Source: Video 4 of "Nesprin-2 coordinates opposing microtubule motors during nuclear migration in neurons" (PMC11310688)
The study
The authors ask how Nesprin-2, a protein of the outer nuclear membrane, links the nucleus to microtubule motors (kinesin-1 and dynein) in migrating mouse cerebellar granule neurons. Here they use a cargo assay in a cell line.

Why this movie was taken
To compare how different constructs affect cargo. COS7 cells express PEX-GFP-FKBP, which labels peroxisomes, plus an FRB fusion. Rapalog, added at 0 min, joins FKBP to FRB and so attaches the fusion to peroxisomes. Three panels, one cell each: left, Kif5B (truncated active kinesin-1 motor); middle, BicD2 (N-terminal part of a dynein activator); right, SR48 (Nesprin-2 spectrin repeats 48-56, without the membrane KASH domain). GFP signal is shown in black on white; blue lines are cell outlines. Microtubules are not shown. Spinning-disk confocal, one frame every 30 s for 1 h; printed clock 0.0 to 60.0 min; playback 20 frames per second. Scale bars 10 µm; bar length differs between panels.

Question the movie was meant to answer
How do the position and movement of peroxisomes change over time after rapalog with each construct, if at all?

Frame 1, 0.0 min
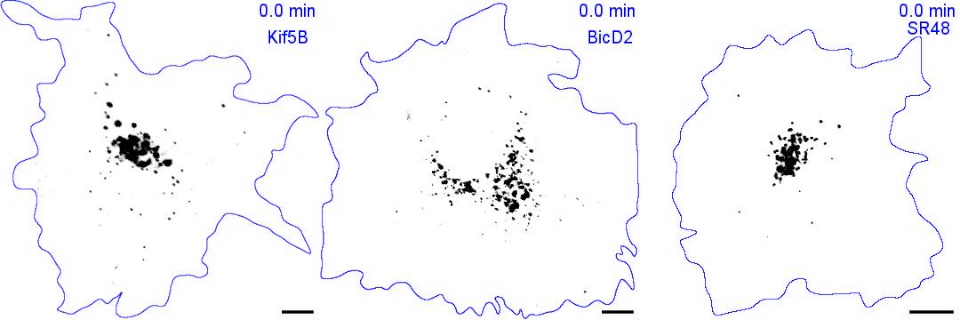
Peroxisomes in these COS7 cells serve as test cargo for microtubule motors. In COS7 cells, microtubules typically radiate from a centrosome near the nucleus, minus ends inward and plus ends toward the cell edge, and most peroxisomes move little, with occasional motor-driven runs. PEX-GFP-FKBP both marks each peroxisome and gives it a docking site; rapalog couples that site to an FRB fusion. Truncated Kif5B should walk toward plus ends, whereas the BicD2 N-terminus should recruit dynein with dynactin and pull inward. SR48 has no motor domain, and without KASH it should not anchor in the nuclear envelope, so any directed transport it causes would have to come from motors the cell already makes. Direction of travel would then hint at which motor dominates.

At rapalog addition, the peroxisomes are still mostly central in all three cells. They form a dense cluster with a few outliers in the Kif5B and SR48 cells. In the BicD2 cell they are looser, curving around an empty rounded area that is probably the unlabelled nucleus, which leaves room for further gathering. The periphery is nearly free of peroxisomes, so outward transport would be easy to detect. One frame cannot show movement, and these starting differences may simply reflect cell-to-cell variation.

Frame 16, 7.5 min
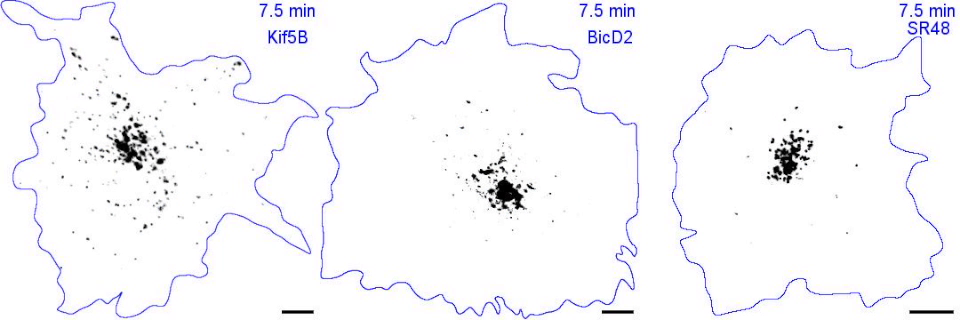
Dynein is gathering the peroxisomes in the BicD2 cell within minutes. By 2.5 min the two arms flanking the presumed nucleus have drawn in and a compact mass has formed beside it, which is denser still by 7.5 min, though scattered peroxisomes remain. The meeting point is probably the centrosomal region, where minus ends converge, but neither is labelled.

Kif5B drives the opposite movement, with a lag. Its cluster changes little for about 4 min, then sheds peroxisomes from 5-6 min, and by 7.5 min they are spread through the cytoplasm, a few close to the cell edge. This fits plus-end transport. The delay might reflect slower motor loading or the work of pulling apart a tight cluster; one cell per construct cannot decide.

The SR48 cluster stays central, with only slight loosening and shifting outliers. SR48 therefore has not yet produced clear net transport, perhaps because it must first recruit and activate the cell's own motors.

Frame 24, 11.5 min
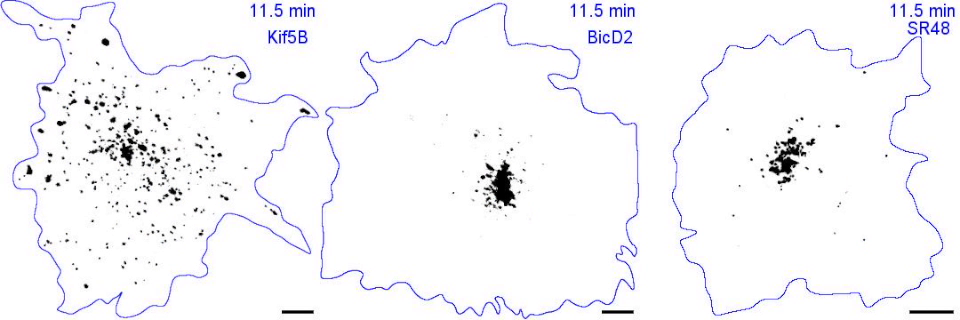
Kinesin-1 is now emptying the centre of the Kif5B cell. The central cluster breaks up steadily from 8 to 11 min, with some peroxisomes strung in curved files that probably follow microtubules. From about 9 min they collect in clumps at the cell margin and in its corners, as expected if plus-end-directed motors carry cargo to the ends of their tracks and hold it there. The sudden enlargement of spots throughout this cell at 11.5 min is probably a focus or contrast shift, not peroxisome growth.

In the BicD2 cell, dynein has brought in most of the remaining stragglers. The mass becomes tighter and stays in place, so transport there is nearing completion.

The SR48 cluster remains central, but from about 10 min a few single peroxisomes appear farther out, two near the cell edge by 11.5 min. This may be the first outward, kinesin-like transport, though so few could also be occasional spontaneous runs.

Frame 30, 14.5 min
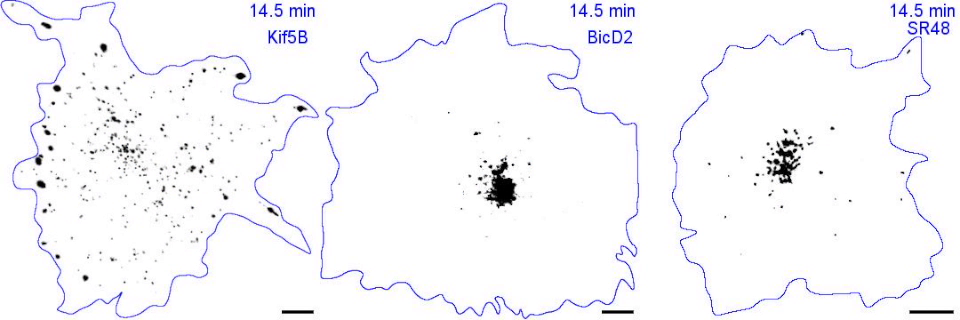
Kinesin-1 is moving from dispersing peroxisomes to packing them at the margin of the Kif5B cell. The central cluster thins to a loose scatter, with a short file pointing outward at about 13-13.5 min, while clumps along one edge become larger and rounder by 14.5 min. This fits motors holding cargo at plus ends, with new arrivals joining those already there. The spots shrink back at 12.0 min, supporting the earlier reading of their enlargement as an imaging effect.

In the BicD2 cell, dynein holds the mass in place and it becomes rounder, with only a few stragglers outside.

SR48 now shows a more convincing outward bias. One peroxisome appears to advance stepwise over 3 min into a corner protrusion, roughly 10 µm, and another lies at the upper margin by 14.5 min. The cluster also loosens. This favours kinesin recruited from the cell's own pool, probably engaging few peroxisomes at a time, but most cargo has not left the centre.

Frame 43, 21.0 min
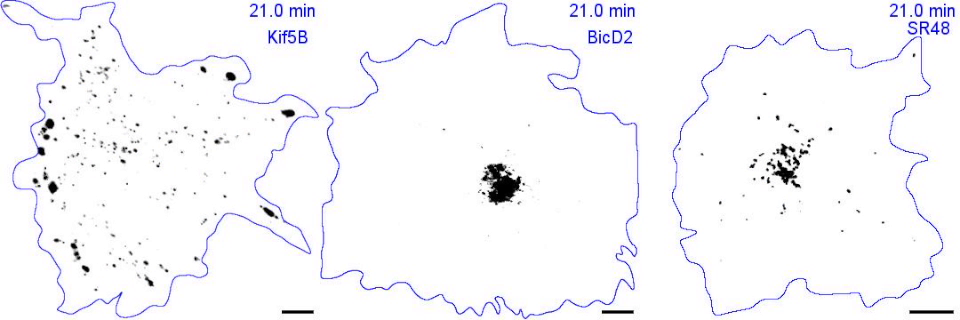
Kinesin-1 is consolidating its cargo at the edge of the Kif5B cell. The central scatter keeps thinning, though a small group remains, while clumps along one flank stretch, touch and join into fewer, larger ones. Others build up near the lower margin from about 18 min. These are probably packed peroxisomes rather than fused organelles. Holding is not permanent: the clump high on the left flank draws out inward into a short file between 17.5 and 18.5 min and is gone by 19 min, and a clump in the upper protrusion elongates at 19 min and gives way to small spots. Several clumps also shift slightly inward from the outline, perhaps because the edge or microtubule ends retract; an outline drawn once would not show this.

In the BicD2 cell, dynein draws in the loose fringe above the mass and little remains outside, so gathering is near its plateau.

SR48 is opening its cluster gradually, with separate peroxisomes now around it, several on the lower right side and a few already on the opposite flank. One stays in the corner protrusion, but the upper-margin one disappears after about 16.5 min. Outward transport thus looks weaker or more intermittent than with Kif5B, and reversals or loss of focus remain possible.

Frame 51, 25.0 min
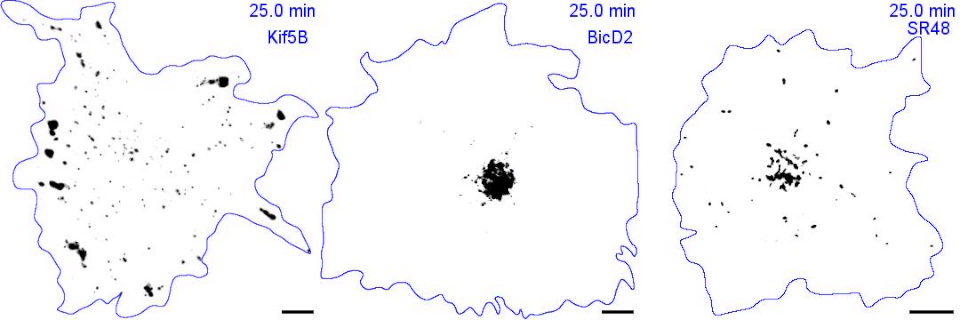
SR48 is now producing clear outward transport. Between 21 and 25 min its central cluster thins into separate peroxisomes, and the number lying well away from it rises from about 13 to 23. Those on the left flank, few at 21 min, now nearly match those on the right, and by 25 min a few sit near the upper, left and lower-right margins. This spread in many directions fits plus-end movement along a radial array better than a few spontaneous runs, and strengthens the case for recruitment of the cell's own kinesin. A sizeable central group remains, about three quarters of the signal, so engagement is probably still partial.

Kif5B keeps supplying the margin: a short file of peroxisomes behind one upper clump draws up to it between 23.5 and 25 min, and neighbouring spots at the lower left join, while the interior thins further.

Dynein holds the BicD2 mass, which fills its notch and rounds up. Several peroxisomes extend from its upper side at 24.5 min but have mostly gone by 25 min, perhaps a brief outward excursion followed by recapture.

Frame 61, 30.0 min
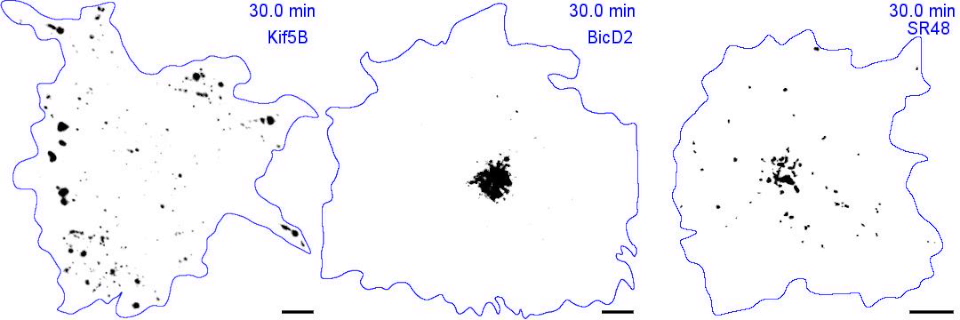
Kinesin-1 still keeps its cargo in the outer part of the Kif5B cell, but the packing there is being remodelled. From about 26 to 27.5 min the lower clumps break into many small peroxisomes spread along the lower margin. The upper-right clump then loosens, drifts inward and splits into several by 30 min. This supports clumps being packed rather than fused organelles. The freed peroxisomes stay near the periphery, so the outward bias persists; local microtubule shrinkage or rearrangement probably releases them, though edge retraction could also contribute. Clumps along the left flank hold, and the interior empties further.

SR48 continues to spread peroxisomes more slowly. More lie along the lower right, some in a loose line suggesting a shared track, and one reaches the upper margin at 30 min. The central group persists and no large peripheral clumps form, consistent with intermittent or partial recruitment of endogenous kinesin.

Dynein holds the BicD2 mass in place; only its fringe fluctuates, as expected at a plateau.

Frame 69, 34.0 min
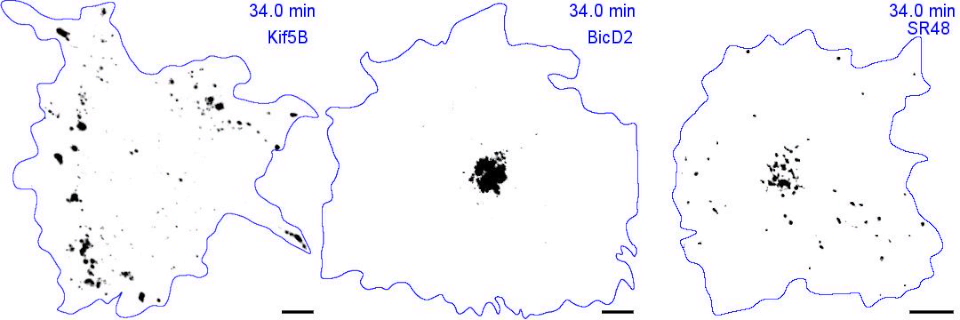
Kinesin-1 is repacking the peroxisomes it released earlier in the Kif5B cell. Many small ones scattered along the lower margin at 30 min gather by 33.5-34 min into fewer, larger clumps low on the left flank and along the bottom. At the upper right, the clump near the protrusion opens into a short file from 30.5 min, and single peroxisomes reach the protrusion's edge by 34 min. The left-flank clumps that had held now sit farther from the outline: the lowest frays into a chain at 31-32 min and regathers smaller, and a streak of small peroxisomes appears above another. Peripheral cargo therefore seems to cycle between packing and release, probably as microtubule ends or the cell edge shift.

SR48's central group separates further into individual peroxisomes, while more lie toward the lower right, with one at the right margin and two at the top by 34 min. Endogenous kinesin probably still acts on few at a time.

Dynein keeps the BicD2 mass together, but the whole mass now shifts, about 2.5 µm in 4 min, toward the area left empty at 0 min. The gathering point itself, or the cell around it, is probably moving. An outlier above the mass moves closer between 30 and 30.5 min, then is no longer seen separately, consistent with capture.

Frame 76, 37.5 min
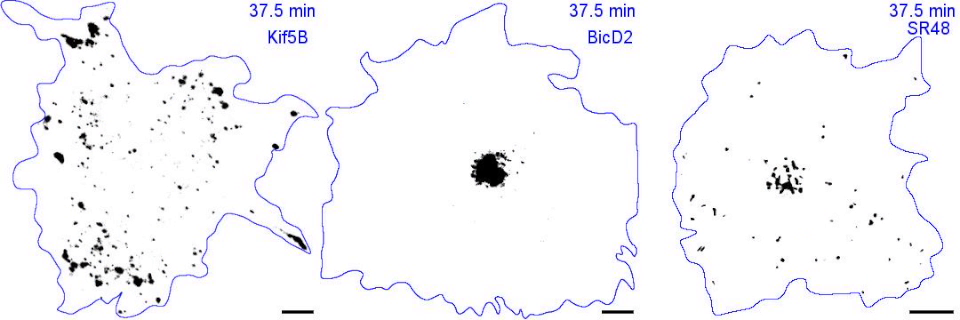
Kinesin-1 takes the peripheral cargo of the Kif5B cell through another round of release and repacking. Between 34 and 36 min the clumps low on the left flank fall apart into many small peroxisomes, as does one higher on that flank. By 37.5 min, clumps line the bottom again, and those in the upper-left protrusion have grown. Part of the sudden gain at 37.5 min may be a focus or contrast shift, since spots look larger across the cell. One left-flank clump and the cargo in the lower-right protrusion stay put, so release is local, perhaps where individual microtubule bundles shrink or rearrange, rather than a cell-wide loss of motor activity.

SR48 keeps peroxisomes spread in several directions: single ones now lie above the central group, and others remain near the left and lower-right margins. Near the top, one appears to step 4-5 µm inward at 36.5 min and return to the edge by 37 min, which hints at weak retention or motors of both directions acting in turn. The central group persists.

Dynein still holds the BicD2 peroxisomes as one mass, now round, while the mass itself completes a shift of about 6 µm since 21 min toward the area that was empty at the start. The centrosome, nucleus or whole cell may have moved; none is labelled.

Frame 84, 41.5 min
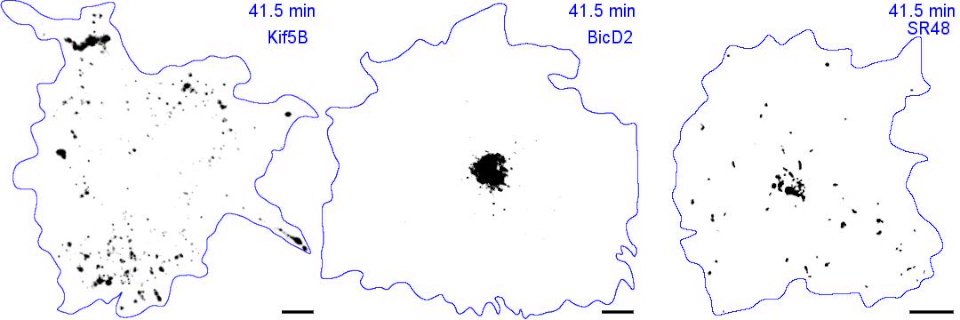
Kinesin-1 keeps the Kif5B cell's peroxisomes peripheral, while local clumps go through another cycle. Along the bottom, separate clumps draw together into two larger groups by 39-40 min, then break by 41-41.5 min into many small peroxisomes, some extending inward. In the upper-left protrusion, clumps instead join into one elongated band. The upper-right clump loosens and only partly regathers, while the left-flank clump barely moves. These opposite outcomes in one cell again point to local changes in microtubule ends or edge shape. Below the left-flank clump, a short file at 39-40 min probably marks a shared track. Spots shrink at 38 min, supporting an imaging contribution to the gain at 37.5 min.

SR48 holds a mixed distribution: peroxisomes remain near the left and lower-right margins, and one now sits near the upper-left edge. The central group rearranges and looks more compact on one side by 41.5 min, so outward transport is probably nearing balance with inward movement or weak retention.

Dynein holds the BicD2 mass; a few peroxisomes flicker just below it.

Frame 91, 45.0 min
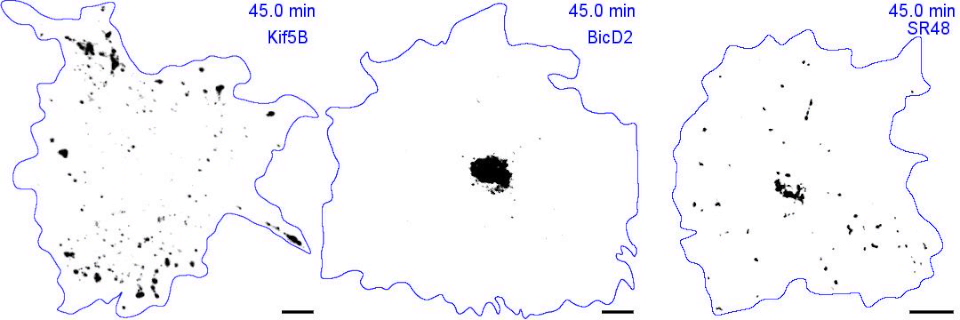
Kinesin-1 repacks some of the Kif5B cell's peripheral cargo while pulling other clumps apart. Beneath the upper-right margin, the loosened clump draws out into a short file at 42 min. A compact clump then forms farther toward the corner by 43 min and rounds up, consistent with released peroxisomes running outward along a shared track and being held again within about a minute. Along the bottom, scattered peroxisomes regather into larger clumps by 44-45 min. The upper-left band does the reverse: it compacts at 42.5 min, splits into two arms by 44 min and frays by 45 min, as if pulled along diverging microtubules. The left-flank clump stays put.

SR48 still moves few peroxisomes at a time: one above the central group becomes a short radial line at 45 min, suggesting a run along a track, though its direction is unclear. The central group shrinks into a compact row holding about half the signal, while the outlying peroxisomes edge up from about 34 to 40. Outward transport has therefore slowed but probably not quite stopped.

Dynein holds the BicD2 mass, which flattens from round to oval without moving far.

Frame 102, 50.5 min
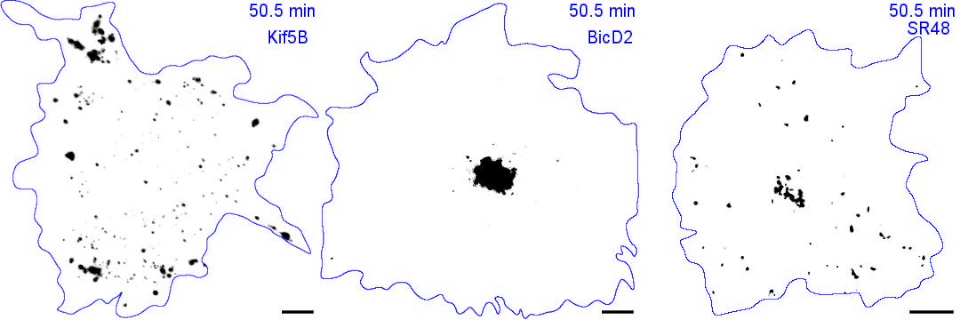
Kinesin-1 keeps redistributing cargo at the edge of the Kif5B cell without returning it to the centre. In the upper-left protrusion, the two arms seen at 45 min rejoin into one clump by 47 min. It compacts, then splits again at 49.5-50.5 min, with parts now deeper in the protrusion, as if motors resumed outward runs on more than one microtubule. The clump beneath the upper-right margin breaks up by 47 min, partly regathers at 48 min and scatters again at 48.5 min, so it is held only weakly. Along the bottom, cargo thins in places while a larger clump forms toward the left. The left-flank clump stays whole but begins to creep inward, about 2.5 µm over the interval. Break-up is again local, and an intact clump can slip away from the edge, perhaps with its microtubules.

SR48 maintains its mixed distribution. The radial line above the central group shortens to a spot near its starting place, so it gives no evidence of a sustained outward run. Outliers persist near several margins, and the central group loosens slightly, consistent with a near balance.

Dynein still holds the BicD2 mass, with only a few peroxisomes outside.

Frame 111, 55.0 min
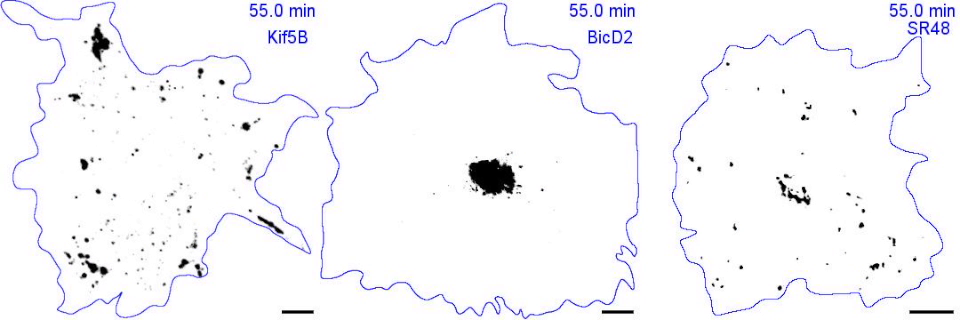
Kinesin-1 still holds the Kif5B cell's peroxisomes peripheral, but several clumps now slip inward. The left-flank clump, long the most intact, speeds up its inward creep, covering about 5 µm in this interval, mostly from about 52 min, and lengthening slightly. The clump near the tip of the lower-right protrusion draws out into a streak by 55 min, shifted back from the tip. Such slow drift looks less like dynein-driven runs than like cargo carried by retracting edges or by microtubules that bend or slide, though neither is labelled. In the upper-left protrusion, the scattered clumps instead converge into two by 53.5-54 min and one mass by 55 min, with a tail pointing toward the cell body. Along the bottom, small peroxisomes disperse, then partly regather.

SR48 keeps single peroxisomes widespread, with a few grouping at the lower right by 55 min. The central group remains, so the mixed distribution appears stable.

Dynein holds the BicD2 mass, whose footprint widens by about a fifth. Almost nothing outside was left to add, so the peroxisomes may be packed more loosely, or more of the mass may lie in focus.

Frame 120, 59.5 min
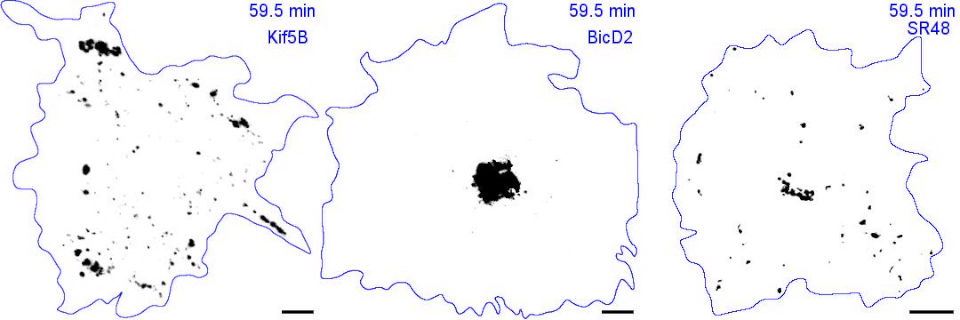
Kinesin-1 keeps the Kif5B cell's peroxisomes peripheral to the end, still cycling between packing and release. In the upper-left protrusion, the lengthwise mass loosens at 56-57 min, regathers into one main clump by 58 min, then spreads into a crosswise band. A file of small peroxisomes behind it suggests a shared track, consistent with cargo stopping where several microtubules end. The lower-left clump scatters and reforms by 58-59.5 min, as does the upper-right one. The left-flank clump stops moving inward: it slides about 2 µm, mostly along the flank, and then holds from 58.5 min.

SR48's lower-right group separates, while single peroxisomes lie near the upper-left, left and right margins. The central row persists, supporting partial outward transport, probably by endogenous kinesin, rather than Kif5B-like clearance.

Dynein holds the BicD2 mass, whose footprint keeps widening although few peroxisomes remain to join it, so loosening or a change of focus is likelier than new arrivals. A small row below it at 56 min is no longer separate by 56.5 min, probably recaptured. With one cell per construct and no FRB-only control here, SR48's effect remains suggestive.

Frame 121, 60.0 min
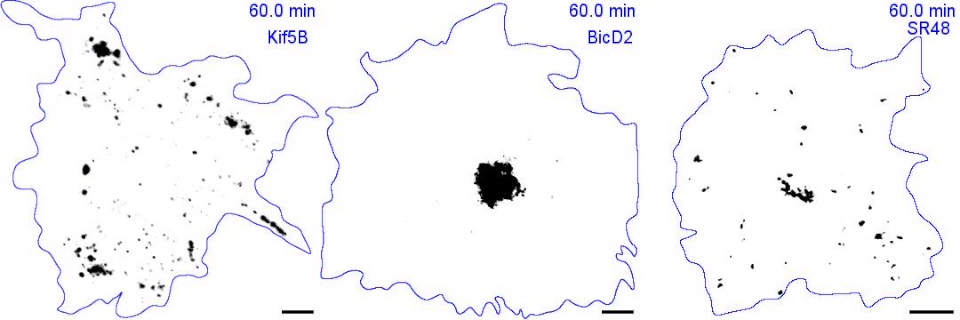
Kinesin-1 is still remodelling peripheral cargo in the Kif5B cell at the last time point. Within 30 s, the crosswise band in the upper-left protrusion contracts into a compact mass with a smaller clump beside it. The file behind it is largely gone, and two short streaks angle toward the mass, as if peroxisomes were arriving on converging microtubules. The clump below the upper-right margin pulls apart into two, while the left-flank clump stays put. Such fast, local changes fit tightly packed organelles rather than fused ones.

Dynein holds the single BicD2 mass, and SR48 keeps its central row with scattered outliers.

Over the hour, Kif5B cleared the centre and BicD2 gathered cargo within minutes. SR48 spread peroxisomes slowly and partially. Because it has no motor domain, SR48 probably recruited endogenous kinesin, but these single cells neither identify the motor nor exclude some dynein activity.

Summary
Peroxisomes report the motor activity of whatever rapalog docks on them. Truncated Kif5B should walk toward microtubule plus ends, which usually lie near the cell edge. BicD2 recruits dynein, which moves toward minus ends, usually central. SR48 has no motor, so directed transport would need the cell's own motors.

Dynein acted first: the loose peroxisomes of the BicD2 cell had a dense core by 2.5 min, most stragglers were in by about 11.5 min, and they stayed as one mass to 60 min. The mass itself shifted about 6 µm between 21 and 37.5 min and later widened.

Kif5B's cargo barely moved for about 4 min, spread from 5-6 min and reached the margin from about 9 min. The central cluster was largely gone by 21 min, after which peripheral clumps repeatedly packed, released and regrouped.

SR48's cluster stayed central at first. Single peroxisomes appeared farther out from about 10 min, and outward spread was clear by 25 min. From about 38 min the number of scattered outliers nearly levelled off, at roughly 35-40, while the central share still slipped from about 59% to 45%. Outward movement therefore slowed, perhaps as return or weak retention came to offset it.

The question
The movie answers the question clearly for these three cells, and partly for mechanism. Kif5B moves peroxisomes from centre to periphery (0, 21 and 34 min). BicD2 gathers them into one central mass and keeps it together (0, 21 and 60 min). SR48 disperses them outward, but more slowly and incompletely: most are central at 21 min, many are scattered by 34 and 50.5 min, and a central row remains at 60 min. SR48 therefore resembles Kif5B in direction and probably recruits endogenous kinesin. This movie alone cannot identify that motor or exclude dynein, and it shows one cell per construct, without an FRB-only control. A companion movie from the study (Video 5) helps: SR48-LEAA cargo stays clustered beside the presumed nucleus for the hour. Nesprin-2's LEWD motif recruits kinesin-1 (PMC13001094), and LEAA alters it, so the spread probably depends on kinesin-1. That too is one cell, and the LEAA change has also been reported to weaken BicD2 binding (PMC13001094).

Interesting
First, Kif5B's clumps break up and reform locally within minutes, and left-flank cargo ends farther from the outline than at 21 min; one intact clump creeps inward from about 45 min. Clumps are probably packed organelles held near microtubule ends that shrink, bend or slide. KIF5B also binds freshly grown microtubule ends poorly (PMC7710357), which could let cargo stop short of the edge. I am confident of the cycling, but not of its cause. Imaging labelled microtubules and the live cell edge, with and without low-dose taxol, would test this.

Second, SR48 cargo leaves a few peroxisomes at a time, while a central group persists. Kinesin recruitment may be limiting, or dynein may oppose it; nesprin-2's dynein/BicD2 site lies in repeats 52-53, close to the kinesin site (PMC13001094), so SR48 could carry both. In Video 5 the SR48-AAVV cell, probably altered at the putative dynein site, holds its cluster for about 30 min and then clears the centre more completely than SR48 does here, which fits opposition but is one cell. Confidence is moderate. Kinesin-1 knockdown, dynein inhibition and single-peroxisome tracking across many cells would separate these.

Third, Kif5B dispersal lags behind BicD2 gathering. Motor loading may be slower, or the tight starting cluster may resist separation. Confidence is low, because starting layouts differ. Measuring FRB-fusion arrival on peroxisomes across many cells, matched for initial clustering and expression, would distinguish them.

